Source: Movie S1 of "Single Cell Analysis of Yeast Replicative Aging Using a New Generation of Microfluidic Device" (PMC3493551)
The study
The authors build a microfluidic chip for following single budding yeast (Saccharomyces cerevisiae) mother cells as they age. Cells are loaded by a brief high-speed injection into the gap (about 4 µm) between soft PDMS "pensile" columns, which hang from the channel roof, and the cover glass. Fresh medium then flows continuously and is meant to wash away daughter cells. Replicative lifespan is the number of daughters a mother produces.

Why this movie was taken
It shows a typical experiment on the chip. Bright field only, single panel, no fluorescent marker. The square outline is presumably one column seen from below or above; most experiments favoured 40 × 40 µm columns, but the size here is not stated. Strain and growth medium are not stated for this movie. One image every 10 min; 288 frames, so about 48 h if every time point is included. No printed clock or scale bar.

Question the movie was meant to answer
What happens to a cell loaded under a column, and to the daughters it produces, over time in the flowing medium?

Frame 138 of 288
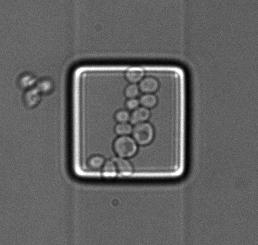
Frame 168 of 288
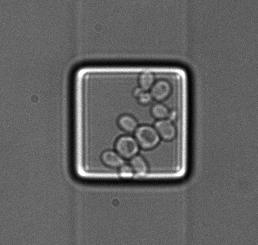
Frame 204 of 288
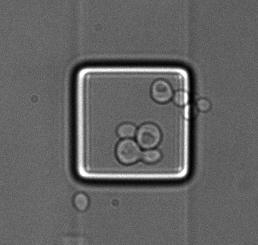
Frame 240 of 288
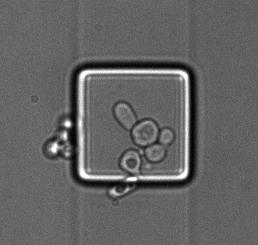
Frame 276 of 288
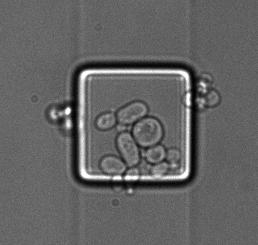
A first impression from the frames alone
The last bud sits on a broad, drawn-out neck that deforms the mother, an hour or more before both cells collapse. Frames: at 204-205 the mother's outline tapers into the bud like a cone. Earlier daughters meet her at a narrow notch (frames 91, 100, 148). The bud becomes tubular by 214, and the collapsed mother at 222 is still teardrop-shaped toward it. Established: septins hold the neck narrow, and septin or cytokinesis defects give wide necks and long buds. Inference: her terminal event may be a failure of neck or septum assembly, with the collapse following through an open neck. The order (mother first, bud 10-20 min later, from the notes) fits continuity between the two. A structural warning visible before death would be useful, because the background counts only divisions.

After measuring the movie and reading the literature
Dying yeast mother buds from a pointed snout
In one movie, one old yeast mother became pointed about three hours before she collapsed and made her last, long bud at that point; a much wider or open junction was not shown, and whether the shape has anything to do with her death is untested.

The tests that would decide the mechanism (septin and scar markers, an exchange test across the neck, many mothers followed to death) cannot be run on this single bright-field movie. What follows concerns one mother and one last bud.

The first reader saw the last bud on a broad, drawn-out neck and inferred failed neck assembly, with collapse passing through an open neck.

Drawn-out is right. Against a fitted circle the mother's outline bulges 1.3-5.3 px in all 15 frames 199-213 and 5.1-6.0 px in 214-216, against 0.6-0.8 px just before; 21 of 24 earlier frames have 1.0 px or less and the other three are tracking jumps. An automatic run flags 11 of 18 frames from 199 on and 10 of 124 before; the early flags are not snouts on the overlay. The point is already there at 199, with a small bud at its tip at 200-201, about three hours before the collapse at 217.

Broad is not established. The neck measures 9-11 px at 201-204, then 5.5-7.8 px at 205-213, within the 4.0-11.3 px range of earlier frames. Against my reading, it is about 1 px wider than in the cycle just before (median 6.0 versus 5.0). The method is focus-sensitive, so only a large widening is excluded.

The open-neck reading is weakly supported. The axis darkens at 212-213 and by eye the bud swings about the tip between 213 and 214, as earlier daughters do before leaving. The mother shrinks between 216 and 217, yet the bud stays plump at 217 and 218 and collapses at 219; an open neck should equalise pressure much faster. Against closure, the axis is bright again at 216. Septum state is therefore unknown.

The second mother makes long buds without a snout (5 of 60 frames flagged, all 1.3 px or less), so the snout is not simply part of making a long bud. She collapsed late in the movie without one in the tracked frames, so a snout is not required for death.

My best reading is aberrant local wall growth at the last bud site, with mechanical shaping as the main alternative. The mother moves about 7.5 px as she collapses, and frames 10 min apart cannot separate drag from death.

The source passages I read do not discuss this shape, but Fig. S3a shows one more tapered old mother. Rebudding in gps1 mutants, the nearest mechanism read, narrows necks and kills daughters. What is left as new is the timing in a single cell.

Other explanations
1. Open neck/septum failure, collapse passing through it (about 0.15). For: bright passage at 201-211; possible 1 px widening over 182-193; bright axis at 216. Against: partial brightness is equally present at earlier necks (relative value 0.58-0.89 in 201-213 versus 0.24-0.98 earlier); bud swings about the tip at 214; bud still plump at 217 and 218. An open micrometre-wide neck should equalise turgor well within 10 min (physical reasoning, not measured), so the delay argues against continuity. A partly blocked neck would still fit.

2. Shaping by flow, neighbours and the gap (about 0.2 for the taper). For: the point lies beside the second mother, and at 216-217 the bud is dragged across the column edge while the mother moves about 7.5 px and collapses; drag could contribute to the death. Against: no bud is visible to be pulled at 199, and the second mother is crowded too without a snout.

3. Budding at or near an old division site (about 0.1). For: linked to cell death in gps1 mutants (PMC3582507). Against: by eye the site is some 70 degrees from the previous daughter at 197-198. No scar stain.

4. Focus or contour artefact (about 0.05). Against: the taper is seen by eye from 199 to 216.

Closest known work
Nearest opened: PMC3493551 (source). Same: Fig. S3a shows a tapered old mother with an elongated daughter. Differs: no comment, and she is not followed to death. Left as new: only the timing in one cell (point at 199, before the visible bud; collapse at 217).
PMC3582507 (opened, keyword passages): gps1 cells rebud inside the old neck, repeated budding narrows it, and 30-40% of daughters lyse. Same: bud-site geometry linked to death. Differs: mutants, daughters die, necks narrow.
PMC11657196 (opened, keyword passages): death scored as flattened cells; no neck shape found.
PMC8973578, PMC4065030, PMC5425278, PMC4140606 (opened, keyword passages): ageing devices or review; nothing on tapered necks found there.
PMC5093138, PMC11433133 (not opened): septin reviews.
Elongated late daughters are recalled from work on divergent ageing; no open paper was found, so this is a lead only.

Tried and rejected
Neck width and axis brightness as tests of opening: too variable to prove equality or closure; they exclude only a large widening. Neck position: withdrawn, because the hand-picked centres were off by 2-5 px. Automatic flagging: 10 of 124 false flags before 199 and 7 of 18 missed after, so the claim leans on the overlays and on frames 199 and 214-216. Bright knob at 198 as the mother's own bud: not adopted, since it is gone at 199 with the departing daughter. Long bud as the cause of the taper: not supported by the second mother.

